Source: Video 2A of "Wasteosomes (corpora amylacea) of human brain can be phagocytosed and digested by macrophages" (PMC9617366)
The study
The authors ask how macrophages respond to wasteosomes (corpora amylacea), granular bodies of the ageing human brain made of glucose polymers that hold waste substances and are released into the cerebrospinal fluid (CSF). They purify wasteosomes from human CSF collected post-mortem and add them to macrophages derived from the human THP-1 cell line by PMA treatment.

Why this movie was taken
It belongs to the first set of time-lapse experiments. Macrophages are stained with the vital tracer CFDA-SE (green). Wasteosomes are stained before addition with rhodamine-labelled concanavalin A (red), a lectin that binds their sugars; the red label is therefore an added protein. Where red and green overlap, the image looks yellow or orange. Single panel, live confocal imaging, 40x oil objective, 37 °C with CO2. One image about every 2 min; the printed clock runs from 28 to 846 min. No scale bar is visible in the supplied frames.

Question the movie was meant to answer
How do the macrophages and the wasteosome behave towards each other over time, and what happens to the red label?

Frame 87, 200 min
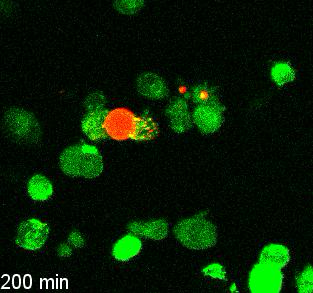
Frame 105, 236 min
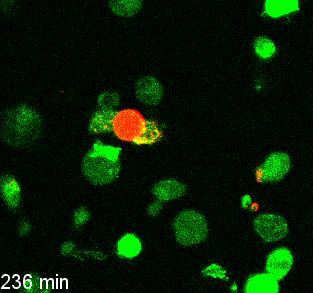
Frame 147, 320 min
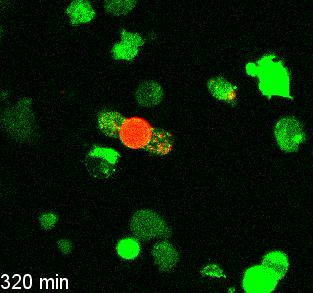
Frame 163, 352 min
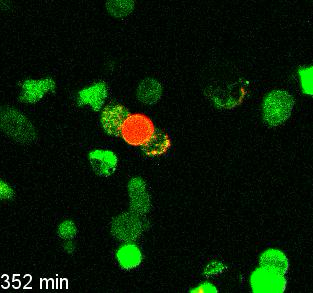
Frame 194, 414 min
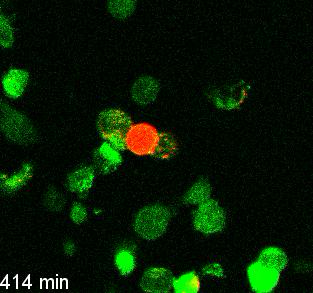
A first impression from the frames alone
A lectin-carrying macrophage abruptly swells and loses tracer soon after contact with another macrophage. Seen: the very bright macrophage presses on the carrier at 308-316 min. The carrier goes from compact and bright to much wider and dim between 320 and 326 min, then remains almost fixed with tracer only in patches. Inference: this resembles lytic death. Cargo or lectin toxicity, contact or light could have triggered it, and one event cannot separate these.

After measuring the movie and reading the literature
Label-carrying macrophage blebs, shrinks, then swells and empties
One macrophage carrying red lectin swelled and lost about half its green dye within about half an hour, but it was already blebbing before its neighbour touched it, so contact did not start its decline; how and why it died is untested.

What cannot be tested comes first: no impermeant dye, caspase marker, Z stack or lectin-only control exists, so rupture, death programme and cause are inference.

The event itself is real, in one cell. Between 320 and 326 min a compact macrophage carrying red lectin doubles its footprint (861 to 1,647 px) and its mean green halves (104 to 53). Integrated green first rises, then falls to about half by 360 min. A crescent remains, nearly fixed, with no recovery. Two static cells in the same frames stay steady and no frame is spliced or repeated.

The proposed link to contact needs correcting. The carrier blebs from 292-296 min and sheds small green bodies while the bright macrophage is still 33-43 px away; first touch is at 306-308 min. The neighbour then separates, and swelling starts at 322 min during that gap. In this one event contact did not start the decline, though it could have hastened rupture. Blebbing and modest shrinkage (roughly 10-25% against the pre-bleb cell) followed by swelling and emptying fits apoptosis passing into secondary necrosis. Primary lytic death remains possible.

Is the lectin to blame? Cannot tell. One other cell in this movie, with no red above threshold and no contact with the bright macrophage, rounds, balloons and ends as a similar crescent. It differs: it enlarged early, swelled over tens of minutes, gained integrated green while swelling, and abutted the lectin-coated wasteosome. In Video 1A one cell beside a red speck widens, blebs and becomes a remnant, in another order. Video 4A, without lectin, holds a crescent at time zero whose origin was not filmed. The full sequence thus repeats in 0 of 5 movies and partly in 1 of 5. My scan missed events visible by eye, so no rate is available.

At 328 min, after the second touch, the bright macrophage shows a compact red spot absent from the earlier frames printed. The carrier's red had already been falling and fluctuates widely, so transfer is only a possibility.

The paper's text does not mention the death in the passages read, but Fig. 2A shows the blebbing carrier at 300 min and its remnant from 420 min, unmarked. It does report label passing between macrophages. Uptake of dead, cargo-laden macrophages by others is known from tuberculosis imaging. What is left is a modest caveat: at least one label carrier in this movie is, in all likelihood, a dying cell.

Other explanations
1. Primary lytic death such as pyroptosis or necroptosis, about 22%. For: fast widening, half the tracer lost; bodies before lysis also occur in pyroptosis. Against: swelling is described as minimal in pyroptosis (PMC5752838), and blebbing and modest shrinkage came first. Not excluded.
2. Contact starts the death, about 4%. Against: blebs with a 33-43 px gap. Untested: an earlier unseen contact out of plane, or contact hastening rupture.
3. Lectin, cargo, light, or dye loading as root cause: cannot tell; compatible with the best reading or rival 1. One similar death without detectable red and one unfilmed crescent in a lectin-free movie argue only that detectable lectin is not necessary for such an end state. No death rates were obtained.
4. Flattening or focus change with intact volume, about 7%. For: one displayed plane though three Z sections were recorded; integrated green rises 26% at 322 min. Against: lasting half loss of tracer and hours without recovery.
5. Display or segmentation artefact, about 2%: two static cells stable.

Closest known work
Nearest known result opened: PMC5752838 (review, passages), apoptotic blebbing then secondary necrosis; same kind of sequence, no wasteosomes or lectin. PMC9617366 (source, opened): same movie, label exchange, no death described. PMC5319838 (opened, passages): human macrophages die with cargo and other macrophages internalise them; there the cargo is bacteria and the corpse is taken up, here at most a speck. PMC12401683, PMC12697764 (secondary necrosis) and PMC10820749 (transfer between phagocytes) were seen only in search results, not opened. Left as new: only that one label carrier in this particular published movie dies, with its decline starting before contact.

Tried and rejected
Contact as initiating cause: rejected by order of events in this one case. Splice or brightness jump: rejected. Automatic scan for a death rate: first version failed its positive control (main 0 events); second found the main event but missed the second main-movie cell and the Video 1A cell, and its three 2B hits were motile or defocused cells. No rate, and no lectin-positive against lectin-negative comparison, is offered. Threshold tracking often fused carrier and neighbour at 324-342 min, so the masked fixed disc was used. Equal loss and gain of red as proof of transfer: withdrawn.

